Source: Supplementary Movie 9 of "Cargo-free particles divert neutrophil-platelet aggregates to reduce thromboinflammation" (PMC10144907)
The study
The authors test whether drug-free polymer particles injected into blood affect how neutrophils and platelets attach to inflamed vessel walls, in human blood flow chambers and in living mice.

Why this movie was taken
It shows the treatment with Poly-A, a degradable polymer with salicylate in its backbone. A 3-4-week-old female C57BL/6 mouse received intraperitoneal LPS (5 mg/kg) to cause systemic inflammation, then unconjugated Poly-A microparticles (no surface ligand) 2 h later. At 3 h the anaesthetised mouse's mesentery was exteriorised and a vessel filmed by intravital microscopy (25x oil). Single merged view: Ly6G+ neutrophils blue (Brilliant Violet 421), GP1b+ platelets green (DyLight 488), Poly-A particles red (Cy5.5). Only objects inside the vessel were counted; those that did not move during the video counted as firmly adherent. 60 frames; the printed clock runs from 0 to about 55 s (about 0.9 s per frame), although the methods state 100 ms intervals. Scale bar 10 µm.

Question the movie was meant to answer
After this treatment, how do neutrophils, platelets and particles behave in the vessel, and do they stay attached, move, or contact one another?

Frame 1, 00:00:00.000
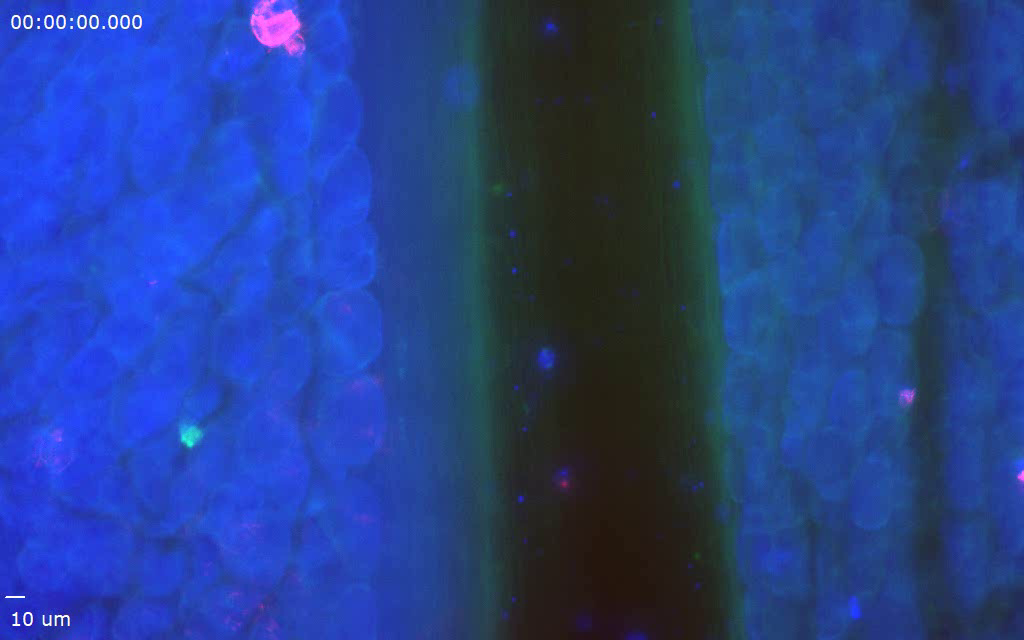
This is a mesenteric vessel, probably a venule, running through fat whose packed, rounded adipocytes glow diffusely, most likely by autofluorescence rather than Ly6G labelling. Blood fills the roughly 120 µm lumen and makes it dark, probably because haemoglobin absorbs light. In other work, LPS acts through TLR4 to make endothelium display selectins and ICAM-1; neutrophils then roll, arrest through β2 integrins and capture platelets, partly through PSGL-1 binding P-selectin. The experiment asks whether circulating Poly-A particles alter this recruitment, perhaps by occupying neutrophils in the blood or, more slowly, by releasing salicylate as the polymer degrades.

About three hours after LPS, the lumen is sparsely populated, with no carpet of neutrophils along the wall and no platelet aggregate. One Ly6G+ body, about 10 µm across, fits a single neutrophil, and two small GP1b+ spots overlie it, so it may already hold platelets, or they may only overlap it in depth. Downstream or upstream of it (flow direction is still unknown), Poly-A signal touches a smaller Ly6G+ spot, which could be a neutrophil carrying a particle or mere overlap in depth. Many Ly6G-channel puncta near the walls are too small for whole neutrophils and may be fragments or antibody clumps. Other GP1b+ platelets appear only as a few faint specks. Bright bodies among the adipocytes lie outside this vessel and do not count. Adhesion cannot be judged until we see what stays put.

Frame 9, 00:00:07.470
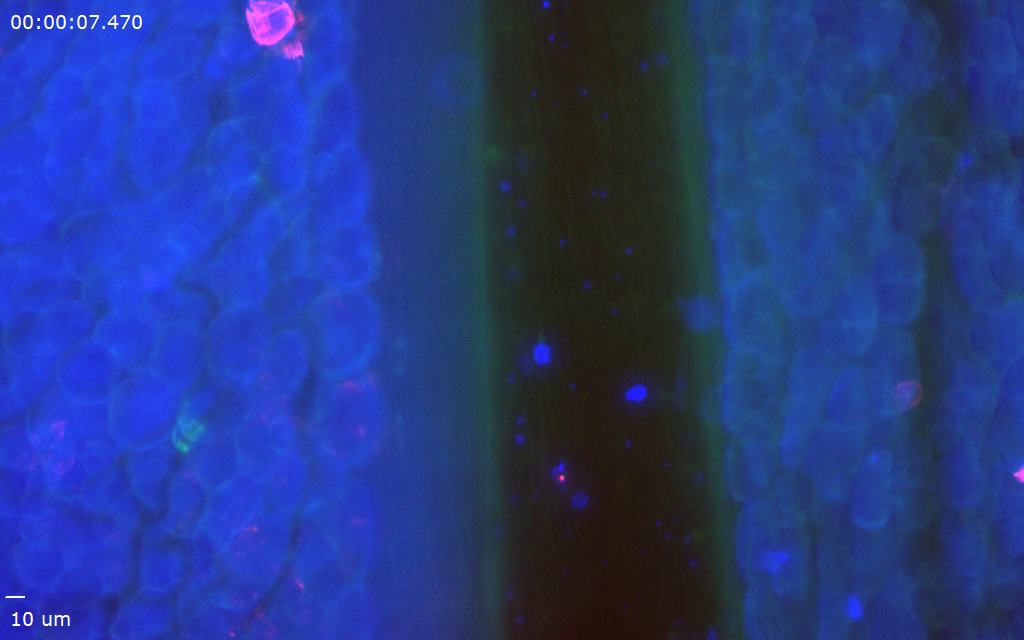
The LPS-inflamed endothelium is now supporting neutrophil rolling, which strengthens the case for a venule. One Ly6G+ neutrophil entered and travelled about 125 µm in 7.5 s, averaging 17 µm/s with uneven steps. Free cells in such a vessel would usually go far faster, so selectin bonds are probably forming and breaking beneath it. A second neutrophil creeps at roughly half that speed, and a blurred one slides along the side wall at about 24 µm/s. All move from the Poly-A site toward the first neutrophil, so the Poly-A site lies upstream.

That first neutrophil has held its place, consistent so far with firm arrest, probably through β2 integrins. Its GP1b signal has shifted from over the cell to its downstream edge and by 5.6 s is drawn out along the flow. This fits a platelet, or platelet membrane, tethered to the cell and pulled by shear, though depth overlap is not excluded. The Poly-A signal and its small Ly6G+ partner also stay put together; this favours attachment over chance overlap, but does not show whether a whole neutrophil holds the particle.

Many small Ly6G-channel puncta near the wall drift downstream at about 2-6 µm/s while others stay fixed, so part of this population is loosely tethered material rather than fixed deposit; a focus shift probably makes more of them visible. No rolling cell visibly carries Poly-A or GP1b+ platelets.

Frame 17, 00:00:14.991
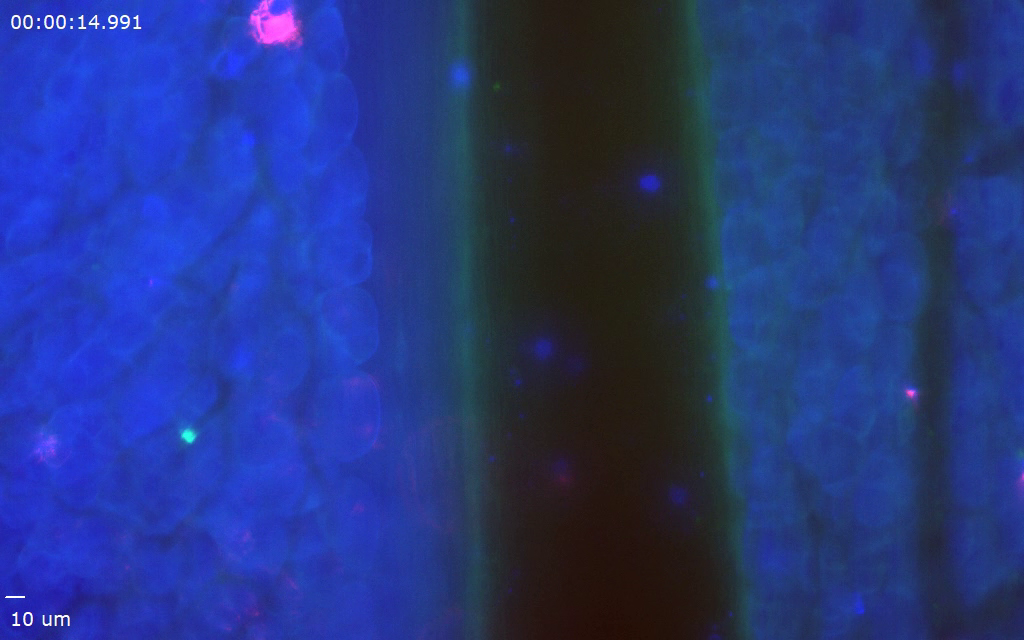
The vessel now carries a second Poly-A signal downstream at rolling speed. A large, faint disc, its size set by defocus, enters upstream beside the side wall and advances at about 11 µm/s, drawing level with the fixed Poly-A site but well to one side of it. This matches the slower rolling neutrophils and is far below free flow, so a particle, or a cell carrying one, is probably rolling at a deeper level of the wall; no Ly6G+ partner can be separated from the background.

The endothelium keeps neutrophils rolling at different speeds, probably reflecting selectin bond number and local shear. The faster cell covers about 110 µm at an uneven 10-20 µm/s; the side-wall cell averages about 24 µm/s and leaves downstream. The slow roller holds near 10 µm/s, passing about 10 µm from the fixed Poly-A without stopping or visibly taking it up. Another roller has entered upstream.

The stationary neutrophil has stayed put for 15 s, and a Ly6G+ body on the opposite side wall also holds, so arrest and rolling coexist. GP1b signal stays at the arrested cell's downstream edge until about 13 s, too lasting for a passing platelet. It then vanishes within one frame as focus moves toward mid-vessel, so release and blur cannot be told apart. The fixed Poly-A merely dims. A separate GP1b+ speck moves beside the opposite wall at about 5 µm/s, consistent with a platelet on transient bonds.

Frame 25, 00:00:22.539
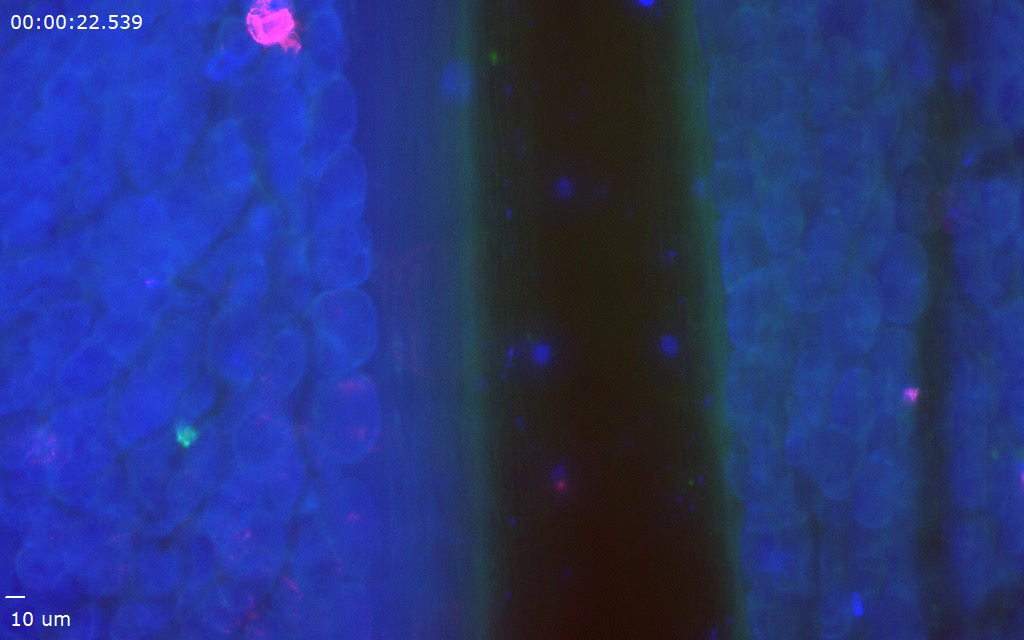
LPS-activated endothelium is holding some neutrophils while others roll past, and rolling can give way to a near stop. The cell that entered upstream advances about 77 µm at roughly 8-20 µm/s, then only about 2 µm in the last second. Probably more selectin bonds, or early β2-integrin engagement, are slowing it; one such interval shows a pause, not arrest. The slow roller passes the arrested neutrophil without sticking and continues at about 12 µm/s, while the faster one reaches the downstream edge of view.

The arrested neutrophil has now held for 22 s. A small Ly6G+ body slides along the side wall to the held one there until they can no longer be told apart, and no separate body is seen leaving downstream; capture or overlap in depth are both possible.

The second Poly-A signal keeps moving at about 11 µm/s along the deeper side wall, passing the level of the arrested neutrophil without approaching it. It narrows to its smallest disc near 17 s, when focus is closest to mid-vessel, which supports a position deep along the vessel's side. The fixed Poly-A and its Ly6G+ partner sharpen as focus returns, so their dimming was optical. The GP1b+ speck slows to about 2 µm/s, consistent with stronger transient tethering. Near the arrested cell, GP1b signal is weak or absent until a faint spot reappears close to its downstream side at about 22 s. No platelet aggregate forms.

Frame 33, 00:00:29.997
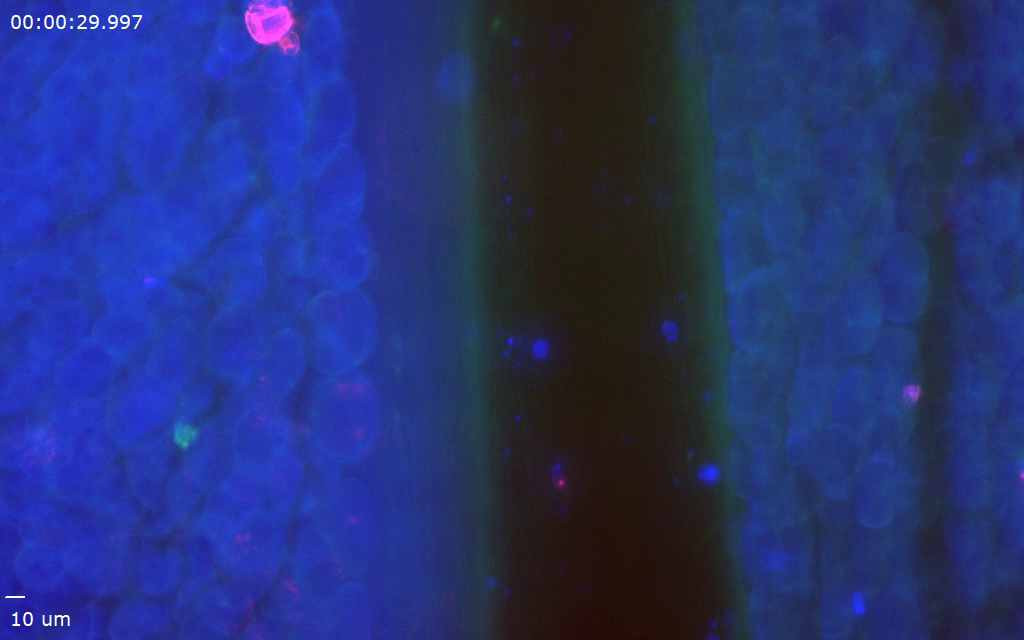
The inflamed endothelium has slowed one neutrophil to a creep without stopping it. The cell that paused earlier drifts about 6 µm downstream relative to the arrested neutrophil, roughly 0.8 µm/s and directed with the flow, so very slow rolling is likely. In other work, E-selectin with ICAM-1 supports rolling below 1 µm/s through partly activated β2 integrins (PMC4411303). By the study's criterion it is not firmly adherent.

The older slow roller leaves downstream at mostly 10-15 µm/s after one quicker step, so prolonged rolling need not end in arrest. A new neutrophil enters near the side wall at about 32 µm/s, probably held by few bonds.

Poly-A shows three behaviours here. The original signal and its Ly6G+ partner stay fixed. The deep, blurred one rolls on at about 11 µm/s. At 26.3 s another streaks through the central lumen over at least 145 µm within a single frame, as free-flowing material would, so particles are still circulating and most contact with the wall must be brief or absent.

The GP1b+ speck beside the held side-wall body continues at about 2 µm/s; a second, along the wall used by the new neutrophil, quickens from about 1 to 2-3 µm/s, and that neutrophil nears it without clear contact. GP1b signal lies close to the arrested neutrophil's downstream side until about 25 s and overlies it again in one frame at 29 s, so platelet contacts there look brief. The neutrophil has held for 30 s.

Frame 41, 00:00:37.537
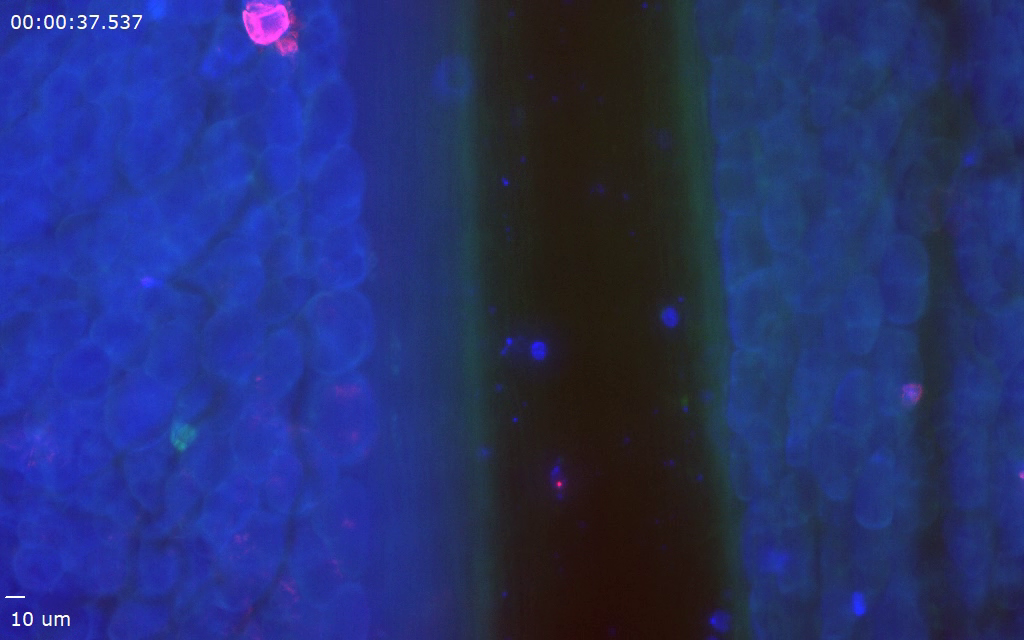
The LPS-inflamed endothelium is loosening its hold on the creeping neutrophil. That cell drifts at about 0.5 µm/s until roughly 35 s, then speeds up to about 3 µm/s by the end, still moving with the flow. This strengthens the case for very slow rolling over a step into arrest; probably its selectin or partly activated β2-integrin bonds are now breaking faster than they form. The fast neutrophil passed within about one cell diameter around 32 s, but the speed-up came over two seconds later, so a direct push is unlikely.

That fast cell rolls on at an uneven 24-43 µm/s and leaves downstream, passing a GP1b+ speck without visibly collecting it. The speck advances at 1-4 µm/s, then about 6-7 µm/s, consistent with a platelet's transient tethers releasing. Another neutrophil now enters upstream along the same wall.

The blurred Poly-A signal moving along the deeper side wall passes the level of the held Ly6G+ body there and leaves downstream, having crossed the whole view in about 30 s without stopping. Unconjugated particles can therefore travel along the wall slowly without arresting, either on their own or on a cell too defocused to identify.

The arrested neutrophil has held for 37 s, in focus and without lasting GP1b signal. The original Poly-A and its Ly6G+ partner also stay fixed, and no passing cell joins them.

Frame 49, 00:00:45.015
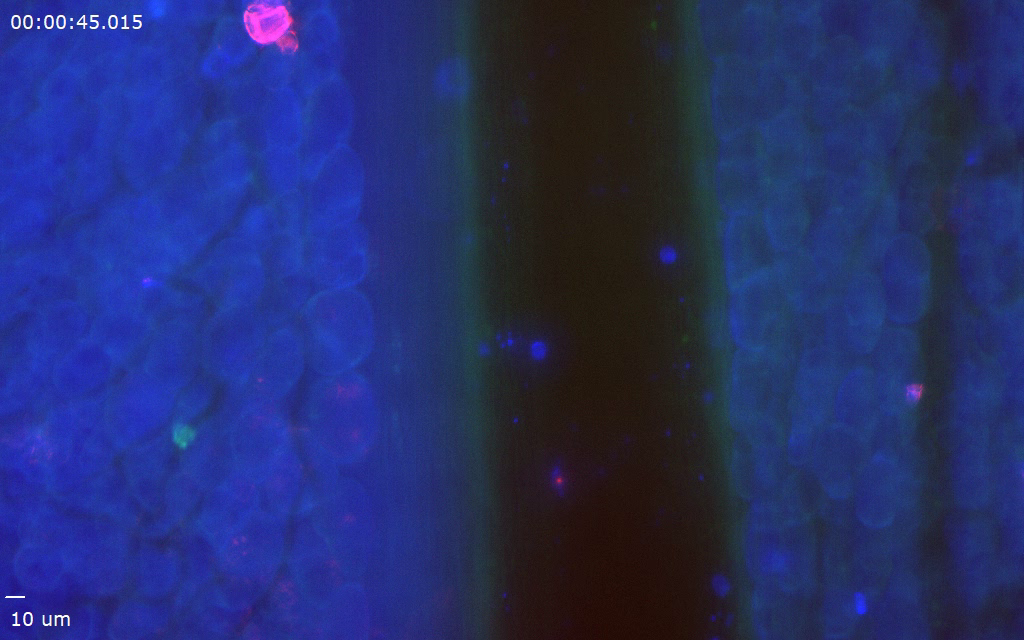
The inflamed endothelium is braking cells again. The formerly creeping neutrophil sped up to about 8 µm/s by 40 s, slowed to about 2 µm/s between 41 and 44 s, then quickened slightly, always moving with the flow. Such stepwise speeds fit selectin bonds breaking and reforming under slow rolling, not progress to firm arrest.

The neutrophil following upstream also slows, from roughly 4 µm/s almost to a stop, and the GP1b+ speck on the same side falls from about 6-7 to 2 µm/s. A local dip in shear could slow all three. A vessel-wide drop is less likely, because a small, blurred Ly6G+ body along the opposite wall advances in bursts of about 11 µm/s near 39 s and 11-12 µm/s at the end. It draws level with the arrested neutrophil without touching it.

That neutrophil has now held for 45 s. Between it and the nearby wall sits a small cluster of Ly6G+ puncta, about 15 µm from the cell, that has hardly moved in this interval while other puncta still drift past; the held ones may be neutrophil fragments bound to the endothelium.

The fixed Poly-A and its Ly6G+ partner stay together, within about 2 µm of their earlier position, dimming as focus shifts; no passing neutrophil or platelet joins them. At 42.2 s a narrow Poly-A streak runs at least 80 µm along the lumen in one frame, another freely flowing particle that does not adhere.

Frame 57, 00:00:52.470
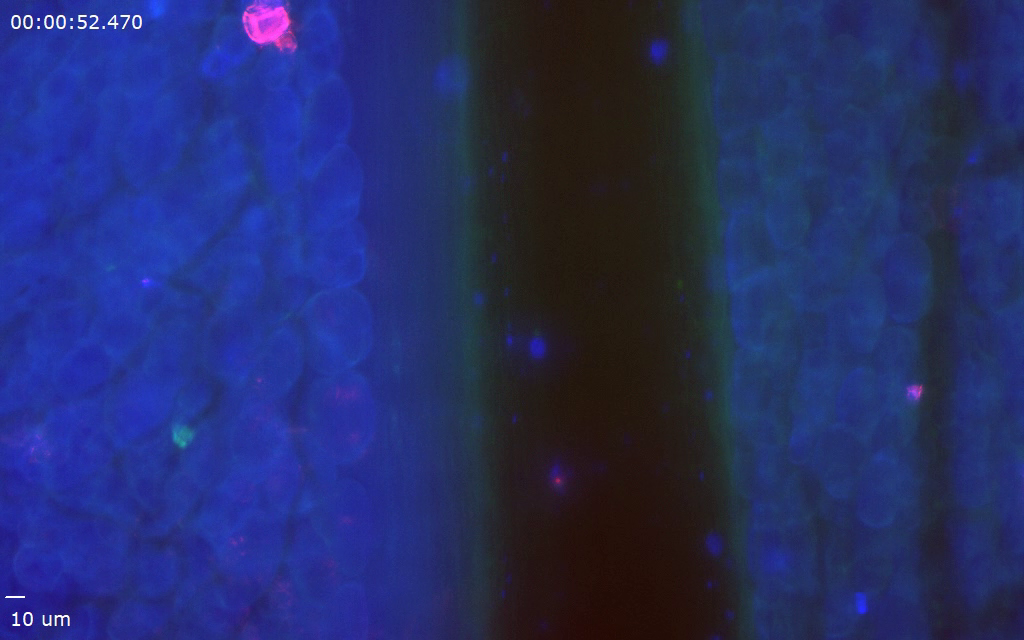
The LPS-inflamed endothelium is releasing the formerly creeping neutrophil, but in steps. It advances about 105 µm: a burst of 12-15 µm/s until 47 s, a second brake to about 3 µm/s for nearly two seconds, then about 17 µm/s and finally about 27 µm/s. Selectin bonds probably break and re-form in clusters, so neither slow spell became arrest.

The upstream follower also quickens after 49 s, from about 1 to 4-6 µm/s, so a modest local rise in flow could contribute on that side. The small Ly6G+ body along the opposite wall behaves differently: it nearly stops around 48 s, takes one quick step, and averages only about 3 µm/s, slower than before. The GP1b+ speck keeps to about 3-5 µm/s. Each object's own tethers may therefore matter more than any shared change in shear.

The original neutrophil has now held for 52 s, while Poly-A and its Ly6G+ partner also remain fixed. A GP1b+ spot overlies the arrested cell's side for one frame near 47 s. From 49.7 s GP1b signal appears at its downstream edge and strengthens, remaining for the rest of this interval. This fits a platelet held in the sheltered flow behind the cell, though overlap in depth is not excluded. No roller visibly carries Poly-A, and no platelet aggregate forms.

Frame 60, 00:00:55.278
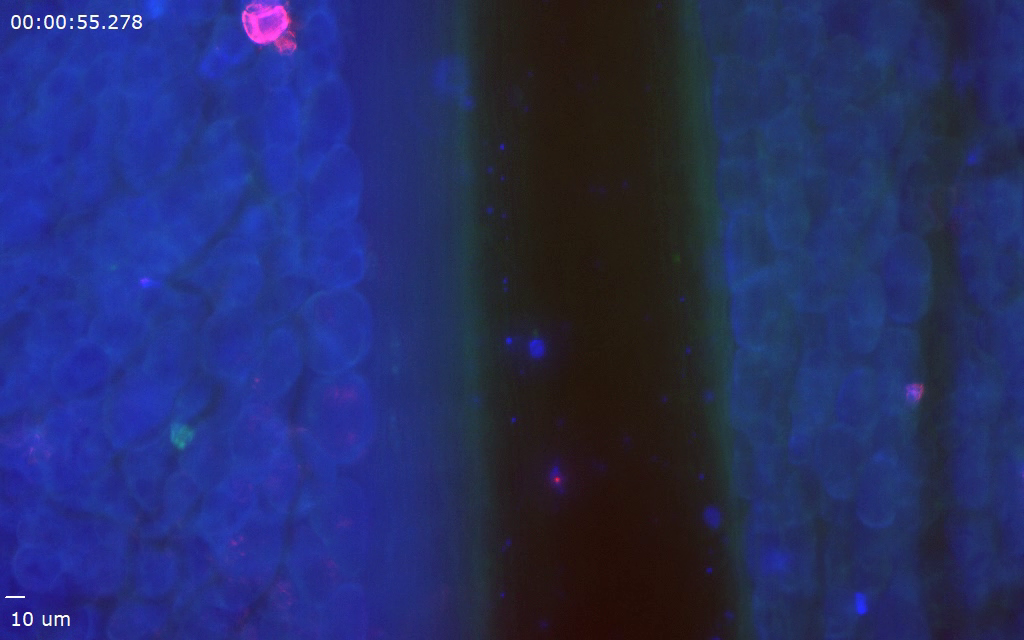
The LPS-inflamed endothelium ends the recording still supporting both rolling and arrest. The once-paused neutrophil leaves downstream at about 13-15 µm/s, slower than its last burst, so some selectin bonds probably still restrained it. The follower advances at about 4-7 µm/s, and the GP1b+ speck at 4-5 µm/s on the same side, consistent with continued transient tethering.

The original neutrophil has held for the full 55 s and meets the study's criterion for firm adhesion, probably through β2 integrins. GP1b signal has now stayed at its downstream edge for over 5 s, as it did during the first 13 s, and is well above background, so a bound platelet or platelet fragment is likely; only depth-resolved imaging could exclude overlap.

The fixed Poly-A and its small Ly6G+ partner have stayed together throughout, favouring a stable association; whether a living neutrophil holds the particle is unresolved. No roller visibly takes up Poly-A in these last seconds, and no platelet aggregate forms. The low recruitment fits reduced adhesion, but one vessel cannot attribute it to Poly-A.

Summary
LPS-inflamed endothelium normally slows neutrophils with selectins and arrests them through β2 integrins, as known from other work; neither molecule is labelled here. This mesenteric vessel, probably a venule, supported both rolling and arrest. One Ly6G+ neutrophil held its place from 0 to 55 s, and another Ly6G+ body stayed at the side wall. Other neutrophils rolled past at about 8-40 µm/s. One rolled in at 8-20 µm/s, nearly stopped at about 22 s, crept at 0.5-0.8 µm/s until 35 s, then sped up in steps, braked again near 42 and 48 s, and left after 52 s, so its pauses never became arrest. GP1b signal sat on or just downstream of the arrested neutrophil from 0 to 13 s and again from 50 to 55 s, while a few GP1b+ specks, probably platelets, moved along the walls at mostly 1-7 µm/s. One Poly-A signal stayed fixed beside a small Ly6G+ partner throughout; a second, strongly defocused, travelled along the deeper side wall at about 11 µm/s from about 7 to 37 s; and others streaked through freely at 26 and 42 s. Firmly held whole neutrophils did not visibly accumulate and no platelet aggregate formed.

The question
The movie answers this partly. Most neutrophils seen in this vessel rolled through, while one clearly met the study's criterion for firm adhesion (0, 15, 30, 45 and 55 s). GP1b+ platelets were sparse: most moved, and one probably stayed with the arrested neutrophil for seconds at a time (0-13 and 50-55 s). Poly-A showed three behaviours: attached or lodged with a small Ly6G+ partner (clearest at 30, 45 and 55 s), moving slowly along the wall (about 7-37 s), and free flow (26 and 42 s). Whether a living neutrophil holds the fixed particle, or carries the moving one, is unresolved; no sharply seen roller carried Poly-A. In the study's LPS-only movie about eight neutrophils hold, most with GP1b+ clusters beside them, and in its non-LPS movie many pass but none holds. The low adhesion here therefore fits a reduction, but one vessel per condition cannot establish that Poly-A caused it.

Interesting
1. The creeping neutrophil slowed almost to a stop for over 12 s, then released in bursts. This could mean integrin activation was too weak for arrest. I am confident of the motion, not the cause. Blocking E-selectin or LFA-1 while measuring local flow would test it.

2. Dozens of small Ly6G-channel puncta lie along the walls; many drift downstream at 1-6 µm/s, none upstream, and others hold, including a cluster beside the arrested neutrophil where one drifting punctum stopped by about 28 s and stayed. They could be neutrophil-derived migrasomes, which circulate as roughly 1 µm Ly6G+ vesicles rich in adhesion molecules (PMC11251984), other fragments, or antibody clumps. The motion is clear; the identity is a guess. Isotype controls, a genetic neutrophil reporter and confocal stacks would separate these.

3. Bodies among the adipocytes carry signal in the Poly-A channel, the largest over 20 µm across and present throughout. Resident macrophages may have taken up particles that left the blood, or the tissue may be autofluorescent. Their persistence is clear; their identity is a guess. Particle-free and undyed-particle mice, with macrophage labelling, would test this.

